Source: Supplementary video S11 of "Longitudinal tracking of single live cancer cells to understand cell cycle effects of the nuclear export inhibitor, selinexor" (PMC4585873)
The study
The authors follow individual human HT1080 fibrosarcoma cells by long time-lapse microscopy, with and without drugs, to relate cell cycle stage to each cell's fate. Selinexor binds exportin-1 (XPO1) and blocks export of proteins from the nucleus.

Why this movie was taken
It is one of several examples of a single cell tracked from its birth in 1 µM selinexor. The cells stably express the FUCCI cell cycle indicators: mKO2-hCdt1 (red, G1-phase) and mAG-hGeminin (green, S-phase through G2 and mitosis, degraded at anaphase). Red and green together look yellow and mark early S-phase. Single panel, fluorescence only, no phase-contrast; the tracked cell is in the centre of the field. Images were taken every 10 min; the printed clock, in hours, runs from 0 to 53 h. Whether 0 h is the cell's birth or drug addition is not stated for this file. No scale is given.

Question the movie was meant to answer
How do the FUCCI signals of a cell born in selinexor behave over time, and what becomes of the cell?

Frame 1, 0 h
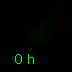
The system is one HT1080 fibrosarcoma cell whose cycle position is reported by two protein fragments destroyed at opposite times. mKO2-hCdt1 builds up in the nucleus through G1, then SCF-Skp2 tags it for the proteasome as S phase begins. mAG-hGeminin is removed by APC/C from anaphase through G1, and accumulates once APC/C-Cdh1 shuts off near S-phase entry. The reporters therefore read ubiquitin ligase activity (PMC10958192), and brightness also depends on how fast the cell makes each protein.

Selinexor blocks XPO1, the exporter that carries proteins such as p53, p21 and FOXO factors out of the nucleus (PMC4272779). Trapped there, they could be expected to hold back S-phase entry or favour death; this movie asks what one cell born in the drug actually does.

At 0 h the central cell carries very little reporter: a faint haze, mostly Geminin with almost no Cdt1, too blurred to outline a nucleus. A cell late in mitosis, or just out of it with Geminin not fully destroyed, would look like this; so would a cell that makes little Geminin or lies out of focus. No division is visible, and without phase-contrast a dark cell's shape and health cannot be judged, so 0 h need not be the moment of birth.

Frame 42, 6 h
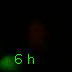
The central cell probably leaves mitosis at about 1.3 h and settles into G1. Faint Geminin strengthens from about 0.5 h and draws into a small compact body by 1.2 h, then disappears within one 10-min step, while weak mKO2-hCdt1 appears at the same place. Abrupt loss fits APC/C destroying Geminin at anaphase, which would date the cell's birth. Two daughters are not resolved and this Geminin is far dimmer than in neighbours, so a cell passing through or out of focus could look similar.

Cdt1 then fills an oval nucleus by 3 h and creeps upward, unevenly, to between one and a half and two times that level by 6 h. It can accumulate because SCF-Skp2 is not yet destroying it. The slow rise fits a weakly made, long-lived reporter; selinexor could contribute, but there is no untreated cell here to compare. A trace of Geminin signal returns with it, only a small fraction of what strongly Geminin-positive cells show, so APC/C-Cdh1 is probably still active.

By 6 h a Geminin-positive neighbour, in S, G2 or M, has entered at the field's edge, probably by migration or re-centring on the tracked cell.

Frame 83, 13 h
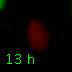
The tracked cell remains in G1 and keeps accumulating mKO2-hCdt1 at a fairly steady pace. Its nucleus is clearly brighter by 8 h and carries between two and a half and three times as much Cdt1 at 13 h as at 6 h, while the trace of Geminin signal fades rather than grows. This implies that SCF-Skp2 is still not destroying Cdt1 and that APC/C-Cdh1 probably remains active, so S phase has not begun. A near-linear rise over hours is what slow production of a long-lived reporter would give.

If Geminin loss at about 1.3 h marked birth, G1 has lasted about 12 h. That would be consistent with a selinexor delay, perhaps through p53 or p21 held in the nucleus, but neither is measured and there is no untreated cell for comparison. The nucleus stays a smooth oval that changes orientation, without fragmentation to suggest death.

Strongly Geminin-positive neighbours pass close by between 9 and 11 h. They show that cells in this culture can be beyond G1, though they may have entered S before the drug acted.

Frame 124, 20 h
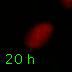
The tracked cell remains in G1, with mKO2-hCdt1 retained and somewhat higher at 20 h than at 13 h and still no detectable Geminin. SCF-Skp2 has therefore probably not started destroying Cdt1, nor has APC/C-Cdh1 shut off. The rise is uneven: the nucleus is dimmer at 14 and 19 h, and brightest at 17 h when it looks more compact. Recovery within an hour or two, without Geminin, argues against S-phase entry; changes in nuclear thickness or focus are likelier. The nucleus also turns and reshapes without fragmenting, as might happen in a crawling cell.

G1 has now lasted about 17 h or more, strengthening the case for a delay, though selinexor's role still needs an untreated comparison.

Passing neighbours include Cdt1-positive G1 cells and, at 14 and 19 h, Geminin-positive ones. By 19 h, my suggestion that such cells entered S before the drug acted is less convincing, unless they are held in S or G2.

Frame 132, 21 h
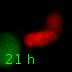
The tracked cell is still in G1, but its nucleus has been rapidly reshaped. mKO2-hCdt1 dims slightly as the nucleus broadens and rounds, and its total then rises by about 40% within roughly half an hour while the nucleus is still broad. That is too fast for the slow reporter accumulation seen so far and cannot come from narrowing; the adjacent G1 nucleus brightens too, so a focus change is likely. Only afterwards does the nucleus narrow into a compact bar, where much the same Cdt1 seems to be packed into a smaller profile. Neither step need mean a change in SCF-Skp2 activity. With no detectable Geminin in it, S-phase entry remains unsupported.

That dimmer and smaller Cdt1-positive G1 neighbour moves in until its nucleus abuts or slightly overlaps the tracked one, while a Geminin-positive cell arrives on the other side. Crowding or crawling could be deforming the nucleus, though cell borders and forces are invisible. Early condensation before death is an alternative, but the nucleus has not fragmented; re-expansion would argue against it.

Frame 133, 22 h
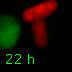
Two Cdt1-positive cells slide past one another, probably by crawling, and both remain in G1: each nucleus keeps mKO2-hCdt1 without detectable Geminin. The brighter, bar-shaped nucleus moves away from the centre, while the dimmer one elongates and takes the central place, still abutting or overlapping it.

The centre of the view has probably passed from the tracked cell to its neighbour. The departing bar carries at least as much total Cdt1 as the tracked nucleus did at 21 h, whereas the newly central nucleus carries about half, much like the smaller neighbour first seen clearly at 20 h. For the central cell to be the same one, it would have had to lose about half its Cdt1 in 10 min while its neighbour doubled, which nothing earlier in the movie approaches. Cell borders are unseen, so this is likely rather than certain. If it is right, the history from birth belongs to the cell that is leaving.

The bright nucleus keeps its shape and intensity without fragmenting, which weakens the case for death. The nearby Geminin-positive cell remains beyond G1, so cells sharing this drug exposure are still in different cycle phases.

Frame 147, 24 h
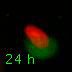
The centred cell remains in G1: its nucleus retains mKO2-hCdt1, so SCF-Skp2 has probably not yet cleared this reporter. The mixed Cdt1 and Geminin signal at 24 h is confined to where a Geminin-positive neighbour overlaps this nucleus. A similar overlap near 23 h disappeared when the nuclei separated, leaving Cdt1 alone, so early S phase is not supported.

The larger, bright G1 nucleus has left and the smaller one stays central, with a footprint more than a third below that of the nucleus followed before 21 h. That lasting difference supports a change of cell at 22 h. This cell's own birth is then not on record, and its G1 can be followed only from about 20 h.

Over about two hours its total Cdt1 signal roughly doubles, although its footprint at 24 h is about the same as at the start. Narrowing near 23 h sharpens the peak but cannot add signal, so a focus change, some real accumulation, or both are likelier than compaction alone.

The nucleus repeatedly turns as Geminin-positive cells, possibly more than one, pass on either side, consistent with crawling. It does not fragment, so death is not evident.

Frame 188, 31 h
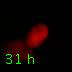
The centred cell remains in G1, as its nucleus keeps mKO2-hCdt1 without lasting Geminin. Once the overlapping neighbour leaves by 25 h, Cdt1 alone remains, confirming that the mixed signal at 24 h was not S-phase entry.

Total Cdt1 signal falls by more than a third between about 25.5 and 27 h, then holds at an intermediate level. Much of the loss comes in two single 10-min steps of about a fifth each. At the first, near 26 h, the nucleus is narrower rather than broader; only the second accompanies broadening. Flattening therefore cannot explain the whole drop, and focus, or modestly lower synthesis or greater turnover, could add to it. S-phase destruction should instead continue toward loss while Geminin rises.

A neighbour near the centred cell at 27 and 28 h carries both reporters across its nucleus, including where it appears unobstructed, so it is probably in early S. If so, selinexor does not hold every cell in G1. By 30 h a dim, broad Cdt1-positive nucleus lies alongside. The centred nucleus turns but stays intact, giving no sign of death.

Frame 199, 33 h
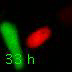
The centred cell remains in G1: its nucleus retains strong mKO2-hCdt1 with no detectable Geminin, even when a Geminin-positive neighbour lies directly alongside. SCF-Skp2 has therefore probably still not begun clearing Cdt1.

Cdt1 signal jumps by more than a third within about 10 min near 32 h and then stays high, too fast for new synthesis. The nucleus keeps nearly the same outline during that jump, so a change in focus or thickness is likelier than lateral compaction. This recovery weakens my suggestion that lower synthesis or greater turnover caused the 25–26 h drop. A small Cdt1-poor spot, possibly a nucleolus, persists in an otherwise intact nucleus, with no fragmentation to suggest death.

As the Geminin-positive cell passes, the centred nucleus becomes tapered, then elongates and turns, perhaps through contact or crawling. Another neighbour briefly carries both reporters near 31 h, again suggesting early S phase in a drug-exposed cell.

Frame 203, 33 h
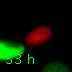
The centred cell remains in G1, but the brightness of its mKO2-hCdt1 falls abruptly to roughly two-thirds of its former level. The nucleus first narrows while staying bright, then dims within one 10-min step as it broadens and its edge softens, and it holds there for the next frame without detectable Geminin. Its total Cdt1 signal falls far less, by about 15–20%, so most of the dimming is the same reporter spread over a broader profile, by flattening or defocus. SCF-Skp2 clearing Cdt1 at S-phase entry should instead lower the total progressively; two dim frames cannot exclude its start, and continued loss with rising Geminin would support it. The high level seen since 32 h was therefore not lasting, and the Cdt1-poor spot is no longer resolved, leaving its identity as a nucleolus uncertain.

The Geminin-positive neighbour also broadens and dims at the same step, which fits a shared focus change. A bright, differently oriented Geminin-positive nucleus then lies beside the still-dim centred one: either that neighbour has reshaped rapidly or another cell has arrived, so focus alone may not explain everything. The centred nucleus stays intact, with no sign of death.

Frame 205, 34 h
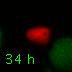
The centred cell remains in G1: its mKO2-hCdt1 brightness partly recovers over 20 min, with no Geminin detectable in its nucleus. The total Cdt1 signal hardly changes while the nucleus shortens and becomes blunt-ended, so the recovery is mainly the same reporter gathered into a smaller profile. The earlier loss did not continue, which argues against SCF-Skp2 having begun to clear Cdt1. The nucleus stays in one piece, giving no sign of death.

The bright Geminin-positive neighbour moves away while a second, dim and broad one approaches on the opposite side. Two cells are therefore present, which favours a new arrival over rapid reshaping of one neighbour at 33 h. The dim cell may be the one that broadened then. Its large, rounded, even Geminin signal could mean mitosis, with Geminin spread through the cell after nuclear envelope breakdown, but a flat or defocused nucleus could look the same; division into two Geminin-negative daughters would decide it.

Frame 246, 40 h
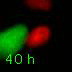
The centred cell is still in G1: mKO2-hCdt1 persists and no Geminin is detectable within its nucleus. Cdt1 dips at 35 h but is bright again by 36 h and remains strong to 40 h, so SCF-Skp2 has probably not begun sustained clearance. Both reporters appear at 40 h only where a bright Geminin-positive neighbour touches the nucleus, which suggests overlap or blur rather than S-phase entry.

A Cdt1-poor area near one end of the nucleus at 36 and 39 h makes a nucleolus more plausible again. The nucleus turns and reshapes but stays whole, with no sign of death.

The dim, broad neighbour is probably the Geminin-positive cell still at the field's edge near 36 h. Two hours without visible division weakens my mitosis suggestion, although a prolonged mitosis remains possible. Dim Cdt1-positive neighbours at 38–40 h show that other cells are in G1, but their histories are unknown.

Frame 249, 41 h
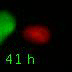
The centred cell remains in G1, and the mixed signal at 40 h was overlap or blur rather than S-phase entry: once the Geminin-positive neighbour draws back, the side that faced it shows Cdt1 alone.

The nucleus turns and narrows over 20 min with mKO2-hCdt1 staying bright, even slightly brighter, then its peak brightness falls to about 60% within one 10-min step as it broadens and its edge softens. The total signal falls less, by roughly a quarter, so part of the dimming is spreading and part is a real loss of collected light. The same sequence occurred at 33 h and reversed, so flattening with defocus is likelier than SCF-Skp2 starting to clear Cdt1. One dim frame cannot exclude that start, but no Geminin is rising yet.

The Geminin-positive neighbour does the opposite, dimming as it broadens early on and brightening again as the centred nucleus dims. A focus shift common to both cells therefore explains this less well than each cell changing its own thickness or height, probably while crawling. The centred nucleus stays whole, giving no sign of death.

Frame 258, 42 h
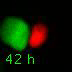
The centred cell remains in G1, and the 41 h dimming has reversed: mKO2-hCdt1 recovers in uneven steps over roughly an hour, ending brightest as the nucleus becomes small and compact. That argues against SCF-Skp2 having begun sustained Cdt1 clearance. Geminin appears with Cdt1 only in a thin strip where a neighbour's nucleus touches or overlaps it, and the strip is gone once they separate, so S-phase entry is again unsupported.

The Geminin-positive neighbour closes in and slides around the centred nucleus, whose long axis turns to lie along the neighbour's facing edge. Contact or crawling probably reorients and squeezes it, though cell borders are unseen. The neighbour's much larger nucleus fits S or G2 growth, but flattening could also enlarge it. It stays whole and Geminin-positive, so it has not visibly divided.

The centred nucleus does not fragment; its compaction resembles earlier reversible episodes, giving no clear sign of death.

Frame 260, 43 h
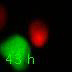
The centred cell remains in G1, and its nucleus is loosening from the compact state reached at 42 h. mKO2-hCdt1 dims modestly over 20 min as the nucleus lengthens and then broadens. The loss is uneven: the end farther from the Geminin-positive neighbour fades most, while the opposite end stays bright. SCF-Skp2 clearing Cdt1 should lower the signal throughout the nucleus, so a tilted or unevenly thick nucleus is likelier, and no Geminin is detectable in it. Re-expansion without fragmentation also argues against the 42 h compaction having been the start of death.

The Geminin-positive neighbour slides past and draws away, so the centred nucleus may be relaxing as contact eases, though cell borders are unseen. The neighbour's nucleus briefly looks elongated with a dimmer flank, then broad again; reshaping or a second overlapping cell could explain this, but Geminin persists and no division is visible. A dim Cdt1-positive G1 cell appears at the field's edge.

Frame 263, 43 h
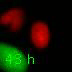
The tracked cell remains in G1, and its nucleus appears to settle back to a more even thickness after the tilted or lopsided state seen earlier. Over 30 min the faded end regains mKO2-hCdt1 while the brightest spot at the other end softens, leaving a smooth oval of nearly uniform signal. That redistribution supports my reading of the uneven loss as a change in shape or tilt, since SCF-Skp2 destruction would not refill one end. Geminin is still undetectable in this nucleus, and it stays whole, so neither S-phase entry nor death is evident.

The Geminin-positive neighbour keeps withdrawing and changes from a bent outline to a broad oval, probably as it crawls; it remains in S, G2 or M without visible division. The Cdt1-positive G1 neighbour moves further in and brightens, its nucleus becoming notched with two arms. It may be folding as the cell migrates, or a second G1 nucleus may overlap it; nuclear fragmentation is possible but not shown.

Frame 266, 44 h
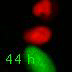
The tracked cell remains in G1 and has probably begun crawling between its neighbours. Its nucleus turns by roughly a right angle, mostly within 20 min, while the Cdt1-positive and Geminin-positive neighbours both shift the same way relative to it. Because the view follows this cell, that shared shift suggests it is moving the opposite way, with its long axis swinging into line with its path. This favours crawling over squeezing by a neighbour as the cause of this turn.

mKO2-hCdt1 brightens during the turn and no Geminin is detectable, so S-phase entry remains unsupported. The Cdt1-positive neighbour brightens too, so focus could contribute alongside nuclear thickening.

That neighbour keeps its notch as it moves, making a single lobed nucleus likelier than chance overlap and giving no support for fragmentation. The Geminin-positive neighbour again lies close to the tracked nucleus, narrower but undivided.

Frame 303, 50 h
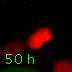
The tracked cell remains in G1: its nucleus keeps strong mKO2-hCdt1 with no detectable Geminin, so SCF-Skp2 has probably still not begun clearing Cdt1. The signal is lower at 45 h, brightest toward one end at 46 h, and lower again in a broad oval at 47 h. From then to 50 h the total Cdt1 signal rises by about 40% while the nucleus shrinks only modestly in outline. Narrowing concentrates reporter but cannot add it, so accumulation over these hours, better focus, or both must contribute. Parts of the nucleus reach the display's ceiling by 50 h, so the true rise may be larger.

By 50 h the nucleus is bent, with an indentation on one side. A crawling cell could fold its nucleus this way; early shrinkage before death is possible, but there is no fragmentation, and re-expansion would argue against it.

The bright Geminin-positive neighbour has gone by 45 h without a visible division. Several dim Cdt1-positive G1 cells pass nearby, and a dim Geminin-positive cell appears by 49 h, so other cells still differ in phase.

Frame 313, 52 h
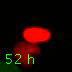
The tracked cell remains in G1: mKO2-hCdt1 stays strong with no detectable Geminin, so SCF-Skp2 has probably still not begun clearing Cdt1. The bent nucleus first opens into a smooth oval with one fading end, then turns roughly at right angles and becomes a bright bar by the later 51 h frames. Losing the indentation without fragmenting favours a reversible fold or tilt over early shrinkage before death. The bar is no smaller than the nucleus at 50 h, so lateral compaction alone does not explain its brightness; greater thickness, better focus or some accumulation could. About half of it sits at the display's ceiling, so its evenness is partly artificial and further Cdt1 gain would not show.

A dimmer Cdt1-positive G1 neighbour comes alongside and slides past as the tracked nucleus turns, so contact or crawling may be reorienting it. The neighbour's rounded nucleus becomes notched and lobed but persists, probably folding as the cell moves, though a second overlapping nucleus is possible. A broad Geminin-positive cell approaches and withdraws undivided.

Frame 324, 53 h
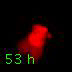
The centred cell probably dies from G1, most likely by apoptosis, without visibly entering S phase. Its nucleus is still a bright bar early in the interval, then within about 30 min loses more than a third of its length and nearly half its bright area, rounding into a small compact body. Knobs break its outline about half an hour later, and by the end it is lobed and dimmer toward one end, with a small mKO2-hCdt1-positive piece apparently separate on the side away from the dim Cdt1-positive neighbour, so overlap does not easily explain it. The signal is at the display's ceiling, so whether it also became denser cannot be read.

Unlike earlier compactions, this one leads to break-up rather than re-expansion. In apoptosis, caspases cut lamins and weaken the nuclear lamina, while actomyosin contraction drives blebbing and helps break the nucleus (PMC8508646). The lobes could be nuclear fragments or blebs filled with leaked reporter; caspase activity and cell borders are unseen.

Geminin never appears in the nucleus, so Cdt1 persisted until collapse. This cell has been in G1 for at least about 33 h if it entered view near 20 h, and longer if it is the one born near 1 h. Proteins trapped by XPO1 inhibition could have sustained the arrest and promoted death, but neither link is tested here.

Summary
FUCCI reports ubiquitin-ligase activity: mKO2-hCdt1 accumulates in G1 until SCF-Skp2 destroys it at S phase, while mAG-hGeminin stays low until APC/C-Cdh1 shuts off. The central HT1080 cell carries faint Geminin that disappears within 10 min at about 1.3 h, probably marking its exit from mitosis, although no division is resolved. Cdt1 then appears, fills the nucleus by 3 h and rises slowly and unevenly to 21 h, without Geminin building up. At 22 h two Cdt1-positive nuclei pass each other, and the view probably changes to the neighbour: the central nucleus is afterwards more than a third smaller and at first carries about half the Cdt1. This second cell also stays in G1; mixed signals at 24, 40 and 42 h came from neighbouring nuclei touching or overlapping it. Its brightness repeatedly falls and recovers, partly as the nucleus narrows or broadens and partly through changes in total signal that suggest focus. Near 52.5 h the nucleus shrinks and rounds, then becomes knobbed with a small piece apparently separate, which suggests apoptosis. XPO1 inhibition could trap p53, p21 or FOXO factors in the nucleus and so sustain arrest and promote death, but none was measured.

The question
The movie answers the question partly. A cell born near 1.3 h accumulates Cdt1 and shows no rise of Geminin for at least 20 h, and the cell followed after 22 h keeps Cdt1 without Geminin until it collapses near 53 h; neither visibly enters S phase or divides. Treating them as one cell with about 50 h of G1 depends on identity at 22 h, where nuclear size and Cdt1 content argue for two cells. Death from G1 is probable, based on shrinkage and break-up, but a dim G1 neighbour lies against the nucleus and recording stops before an outcome is confirmed. A published summary of HT1080 FUCCI tracking reports that many cells treated with selinexor in G1 arrest there and die, while some progress (PMC5503625). Without an untreated control, this movie alone cannot show that selinexor caused the arrest or death.

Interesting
1. Neighbours differ in phase. Geminin-positive cells appear from 6 to 52 h, and nuclei near 27–28 and 31 h carry both reporters, suggesting that some cells enter S in the drug. Moderately sure of the difference, less of S entry. Tracking siblings, adding EdU pulses and staining p21 and p53 would test whether checkpoint levels explain it; in liposarcoma lines selinexor caused G1 arrest even without p53 (PMC4941336), so p53 need not be the cause.

2. Nuclear brightness repeatedly changes and recovers (for example 33–34 and 41–43 h), sometimes within 10 min. Near 34 h the total Cdt1 signal is unchanged while the nucleus narrows, as squeezing would give; at 32 h the total jumps by over a third with the outline unchanged, as focus would give. Sure that both kinds occur, unsure of their cause. Confocal stacks with a constitutive nuclear marker and a membrane label, with and without blebbistatin, would separate shape from focus and also settle which cell is followed across 22 h.

3. Collapse is abrupt: after at least 30 h in G1, the nucleus loses nearly half its bright area within about 30 min while Cdt1 persists. The cell may cross a death threshold directly from G1; moderately sure of the speed, unsure of apoptosis. A caspase-3 reporter, caspase inhibition and longer imaging would test this.

